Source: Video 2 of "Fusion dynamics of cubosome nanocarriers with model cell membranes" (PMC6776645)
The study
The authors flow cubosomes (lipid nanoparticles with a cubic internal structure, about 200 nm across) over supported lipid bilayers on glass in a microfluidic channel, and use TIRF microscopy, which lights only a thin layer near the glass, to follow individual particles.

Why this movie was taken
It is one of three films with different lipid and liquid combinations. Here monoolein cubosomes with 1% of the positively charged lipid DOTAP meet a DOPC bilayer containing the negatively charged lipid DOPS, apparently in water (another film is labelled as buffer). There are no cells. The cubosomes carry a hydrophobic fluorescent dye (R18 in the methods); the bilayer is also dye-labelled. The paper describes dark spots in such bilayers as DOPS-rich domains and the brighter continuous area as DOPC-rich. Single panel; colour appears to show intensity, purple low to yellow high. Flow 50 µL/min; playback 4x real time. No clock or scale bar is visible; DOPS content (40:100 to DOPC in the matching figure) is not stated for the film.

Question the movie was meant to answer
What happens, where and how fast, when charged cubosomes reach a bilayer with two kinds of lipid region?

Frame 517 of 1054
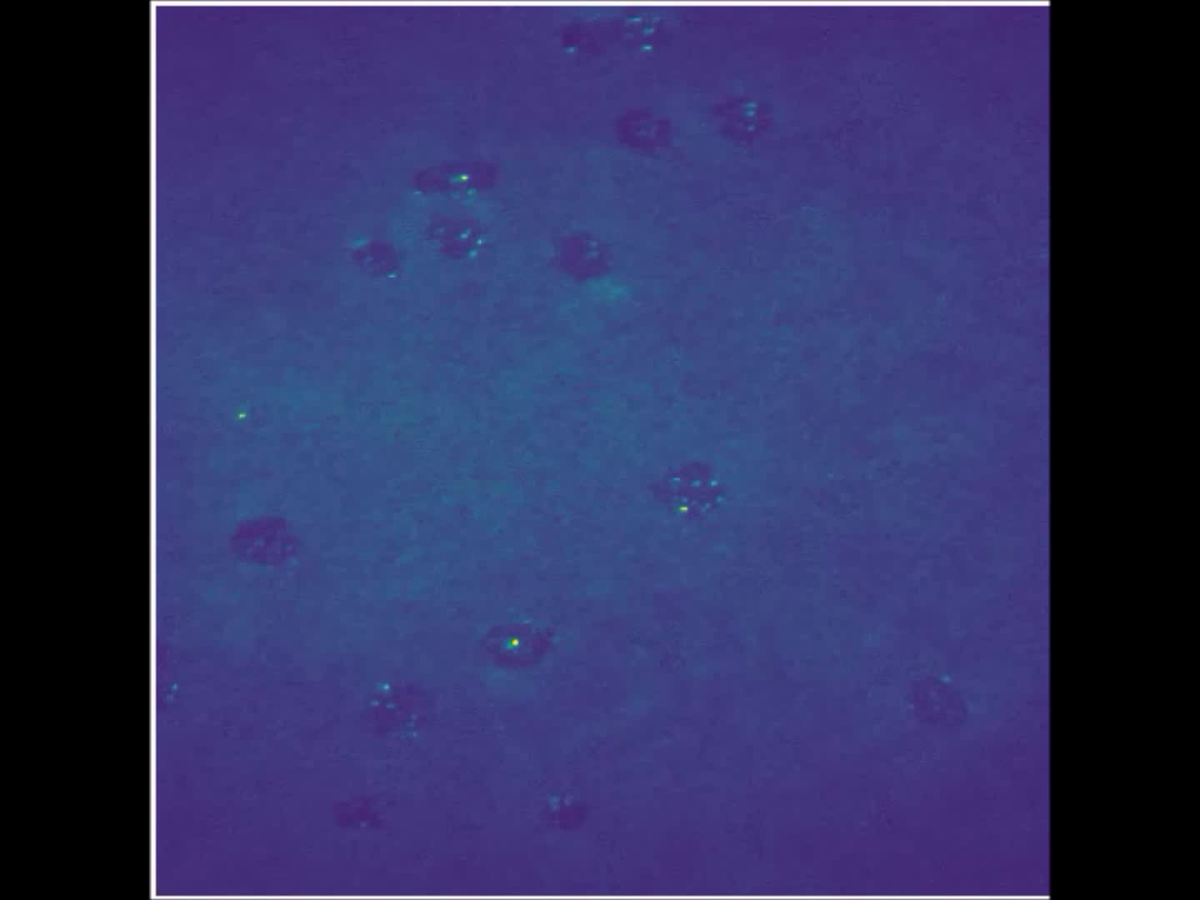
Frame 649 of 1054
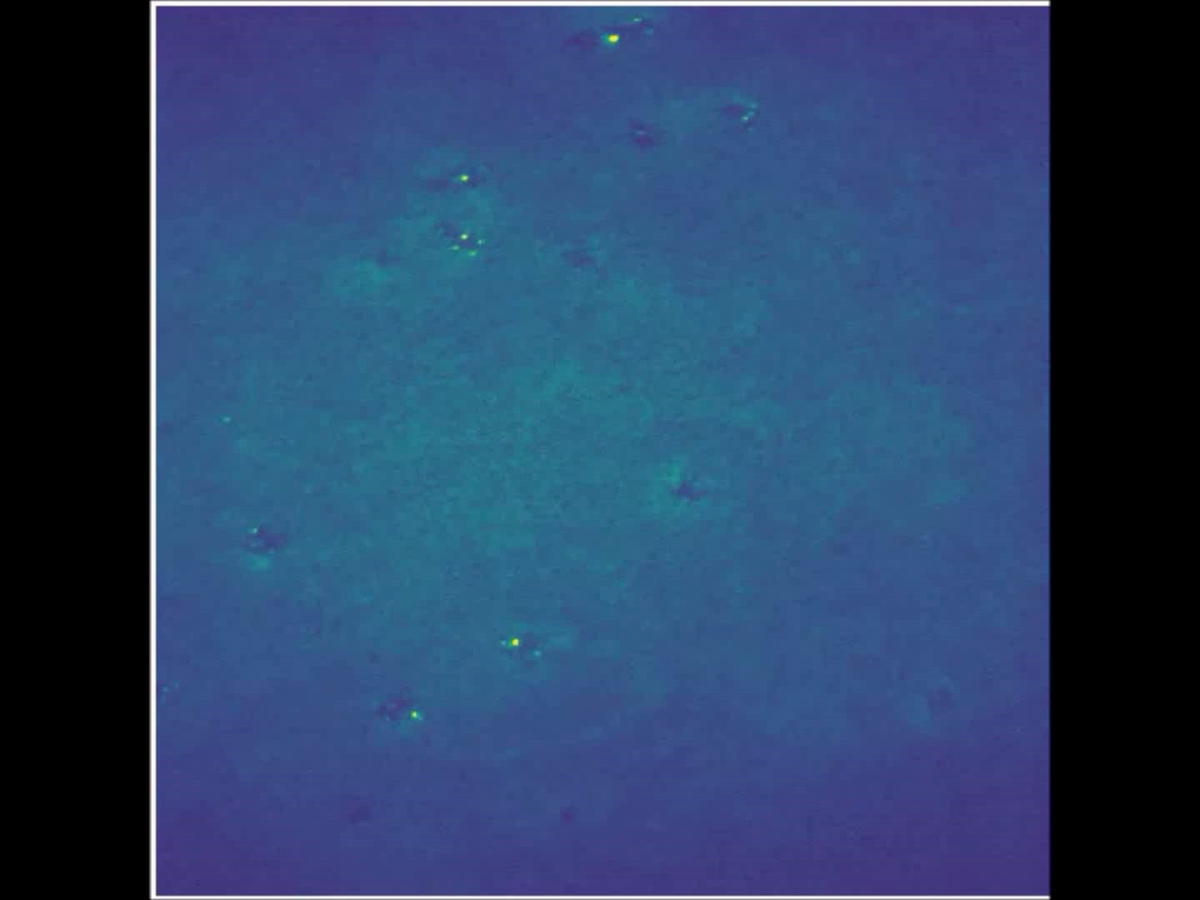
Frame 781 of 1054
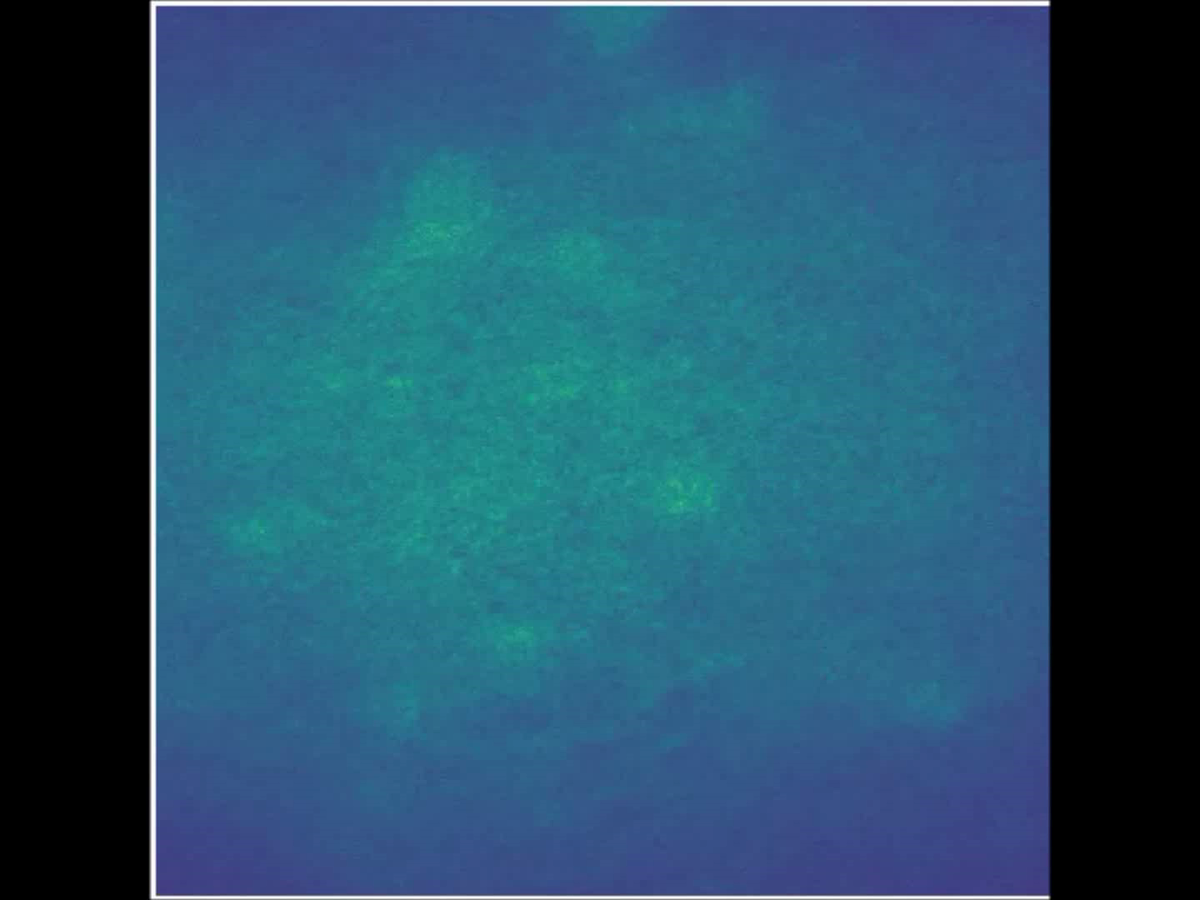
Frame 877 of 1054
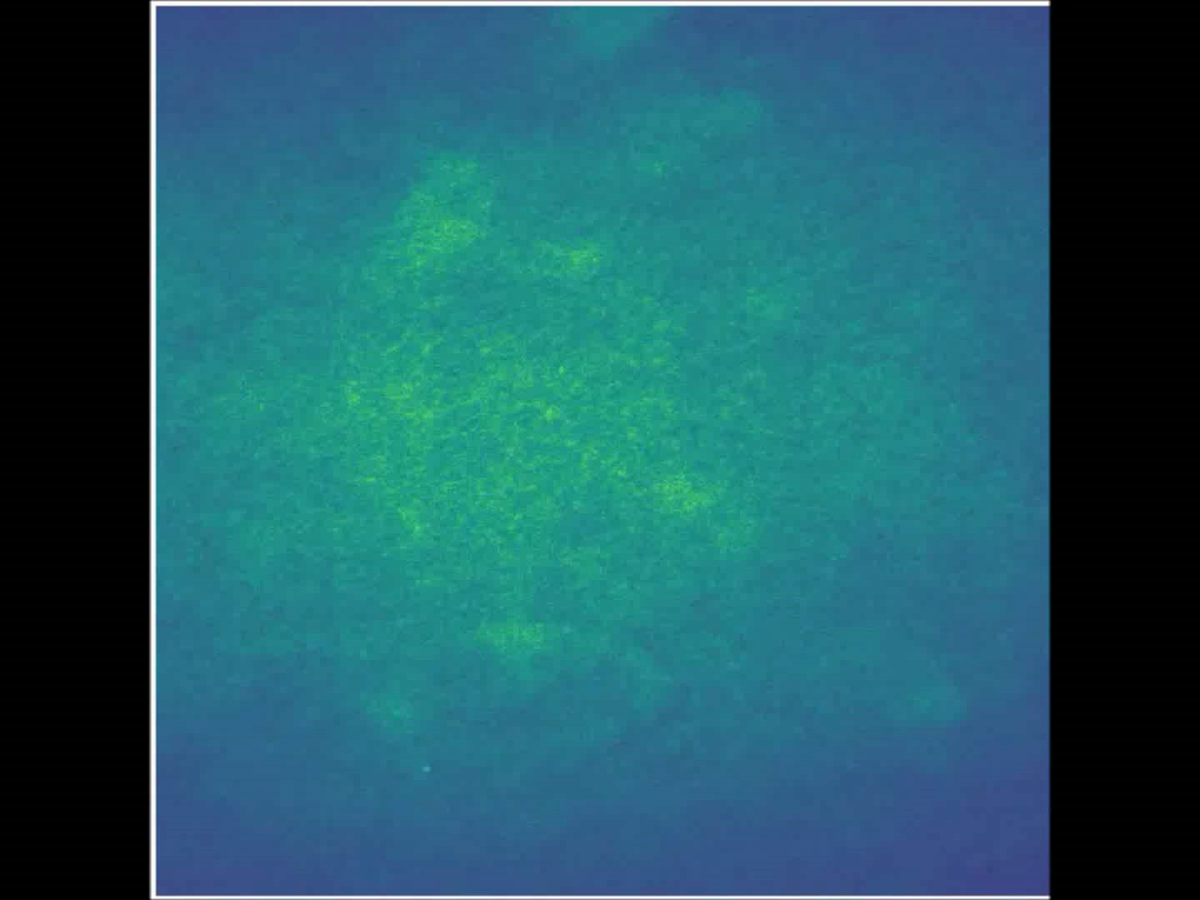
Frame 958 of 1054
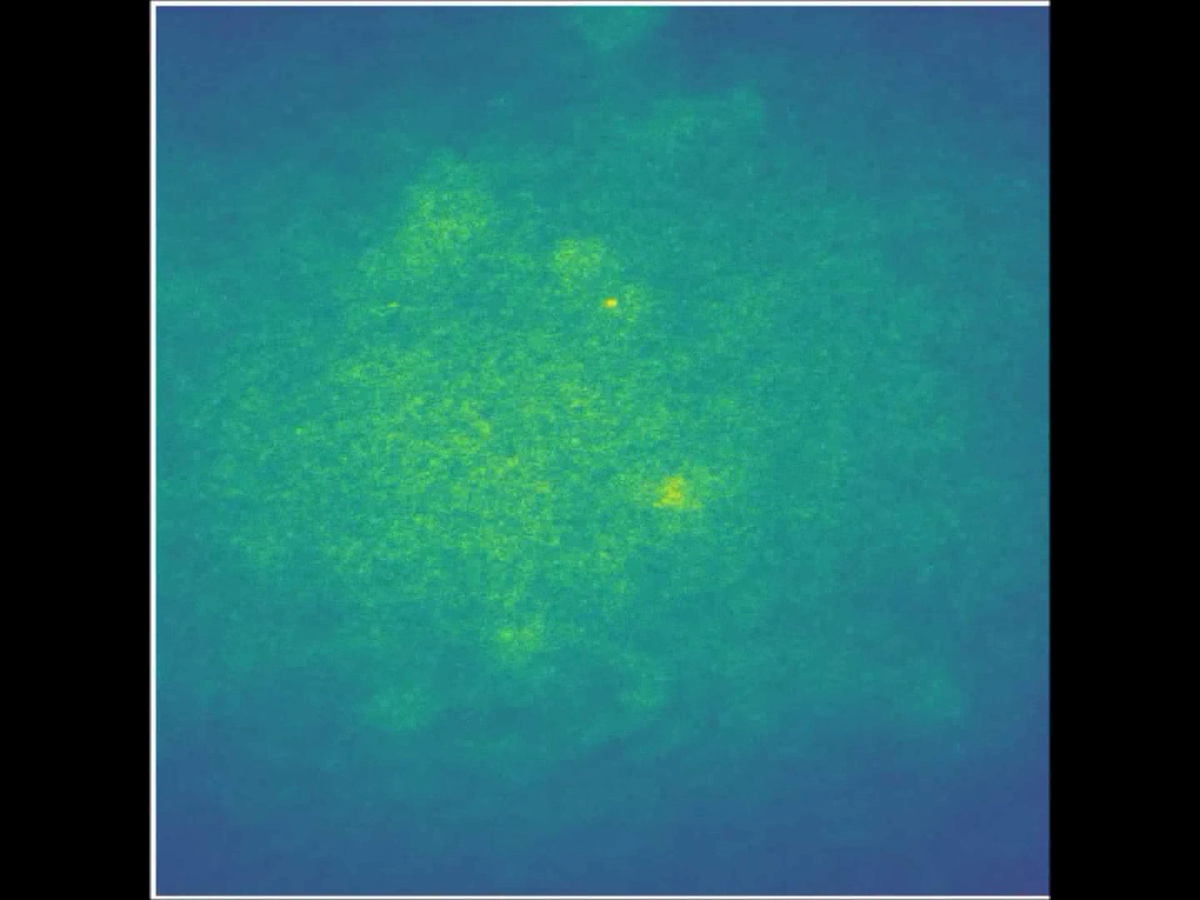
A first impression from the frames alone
Captured cubosomes of different ages lose their compact signal almost together. Frames: four compact particles remain at 723. All are gone at 753, with diffuse glows at or around their sites. Their residence times differ. The lower-middle one is first bright around 422, the upper one of the upper-left pair around 512, and the bright top-edge one only around 649. The far-left and lower-left points vanish just before, between 692 and 723. A fixed docking-to-fusion delay for each particle would spread these losses in time. Inference: release may be triggered when the whole membrane reaches a shared state, such as enough monoolein or DOTAP mixed in to neutralise DOPS or raise fluidity. The notes stress that captured particles are lost at different times, and this clustering of the last survivors is not explained there. With so few particles, coincidence remains possible, and so does a common flow disturbance.

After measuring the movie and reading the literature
Captured particles disappear together as membrane patches dissolve
In two films, lipid nanoparticles stuck on special patches of a model membrane disappear faster and faster while those patches shrink away, whatever each particle's age, but whether the vanishing patches cause the loss was not tested.

No test here manipulates the domains, so what triggers loss remains untested; and one prediction of my first account, loss from the rim inward, failed in the second film once brightness was held.

The first reader saw particles of different ages vanish together between frames 723 and 753. The disappearance is real: 4 of 4 named spots go, in sequence at about 727-744, each leaving a glow, with ages of about 100 to 342 frames. No intensity, sharpness or splice event marks the moment. But the burst is ordinary: 30% of runs of four losses among 63 particles are as short.

What stands out is slower. The risk per surviving particle climbs from 0.05 to 1.54 per 30 frames, and equally steeply among the 24 bright particles alone (0.04 to 1.29), so it is not dim spots fading. Shuffling residence times gives a wider spread of loss times than observed (147 against 98 frames, 0 of 5000). Age does not predict who goes next. Meanwhile the dark domains shrink from about 8400 pixels to 33. Video 3, in buffer, repeats both the rise (0.13 to 1.03; bright particles 0.02 to 1.21) and the shuffle result as its domains vanish. Video 1, without domains, has mostly brief spots (median 8 frames among tracks with at least 3 detections) and no collective end.

Do domains act locally? In Video 2 the lost particle was the outermost in 28 of 42 events against 15.9 expected, and position matters with brightness held. In Video 3 it was 209 of 530 against 148, but position adds little beyond brightness (p about 0.11). Losses in Video 2 also lag the estimated edge by a median of 98 frames, and edge passage predicts loss hardly better than arrival time. So the reader's idea of a shared membrane state survives as a rival: domain decay and particle loss may both follow lipid delivery to the sheet.

The paper already reports that domains are consumed and that particles on them persist and then fuse suddenly, with asymmetric release at a domain edge. Figs 3 and 4 pool fusion times without clock time or position. The nearest other paper opened has a cationic peptide dissolve PS-rich domains before crossing. What is left as new is the shared clock in two films. Next: separate dye channels for domain edge and particle, and staggered pulses of cubosomes.

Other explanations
1. Sheet-wide composition acts on each particle directly, not through its domain (reader's idea): 25%. For: shared clock in 2 of 2 domain films; last-loss times do not differ between domains beyond chance (p 0.12 and 0.80); no brightness-independent position effect in Video 3. Against: position effect in Video 2. Weakly against: the paper says attached cubosomes live longer once the sheet is monoolein-saturated. Simultaneous domain decay and loss cannot tell this from the best account.
2. Small or dim particles finish first, with no role for domains: about 8% as the main cause. For: dimmer lost first in 32 of 42 and 402 of 530 events. Against: the hazard rise persists among bright particles in both films.
3. Independent constant-rate loss: under 3%; hazard rises and the shuffle fails in both films.
4. Fixed docking-to-fusion delay: under 2%; ages at loss 100-342 frames in the 4 named spots, no age effect.
5. Flow, focus or splice event: under 2%; sequential losses, no jump, glows remain.
6. Fading into rising background: under 3% for bright spots; possible for some dim tracks.

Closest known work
PMC6776645 (source, opened): same films; reports domain consumption, slow then sudden fusion on DOPS domains, edge asymmetry. Left as new: loss times follow a shared clock and not particle age.
PMC11348069 (nearest other paper; opened, passages): cationic nona-arginine binds PS-enriched ordered domains, dissolves them, and thereby speeds its own crossing. Same: cationic cargo on anionic domains, dissolution then entry. Differs: peptide, DPPS Lo domains, no single-particle loss times.
PMC13629676 (opened, passages): added DOPC liposomes shrink and dissolve Lo domains in supported bilayers. Same composition-driven dissolution; no docked particles.
PMC12590531 (opened, passages): cubosome fusion with cells; no domain link in those passages.
PMC11940534 (not opened, abstract opening only): bacteria at phase boundaries with domain dispersal.
The source's reference 33 (release after bilayer saturation) was not opened.

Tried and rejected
Burst among the last four losses: not unusual. Rim-inward loss as a general rule: position effect independent of brightness in Video 2, not in Video 3; fitted standard errors for Video 3 were unreliable, so only log-likelihoods are used. Local brightness as predictor: null in Video 2; in Video 3 lost particles sit in dimmer surroundings (percentile 0.417, z -7.9), confounded by particle dimness. Herding towards domain centres: none in Video 2 (0.04 px), slight in Video 3 (-0.4 px). Between-domain differences in last loss: none beyond chance. Per-domain 'last dark' frames: unusable for several domains after 750. Late bright arrivals: mostly short, 1 of 31 tracks lasts 931-1053, so no firm test of post-saturation longevity. Seconds: no clock found, all times are frames.

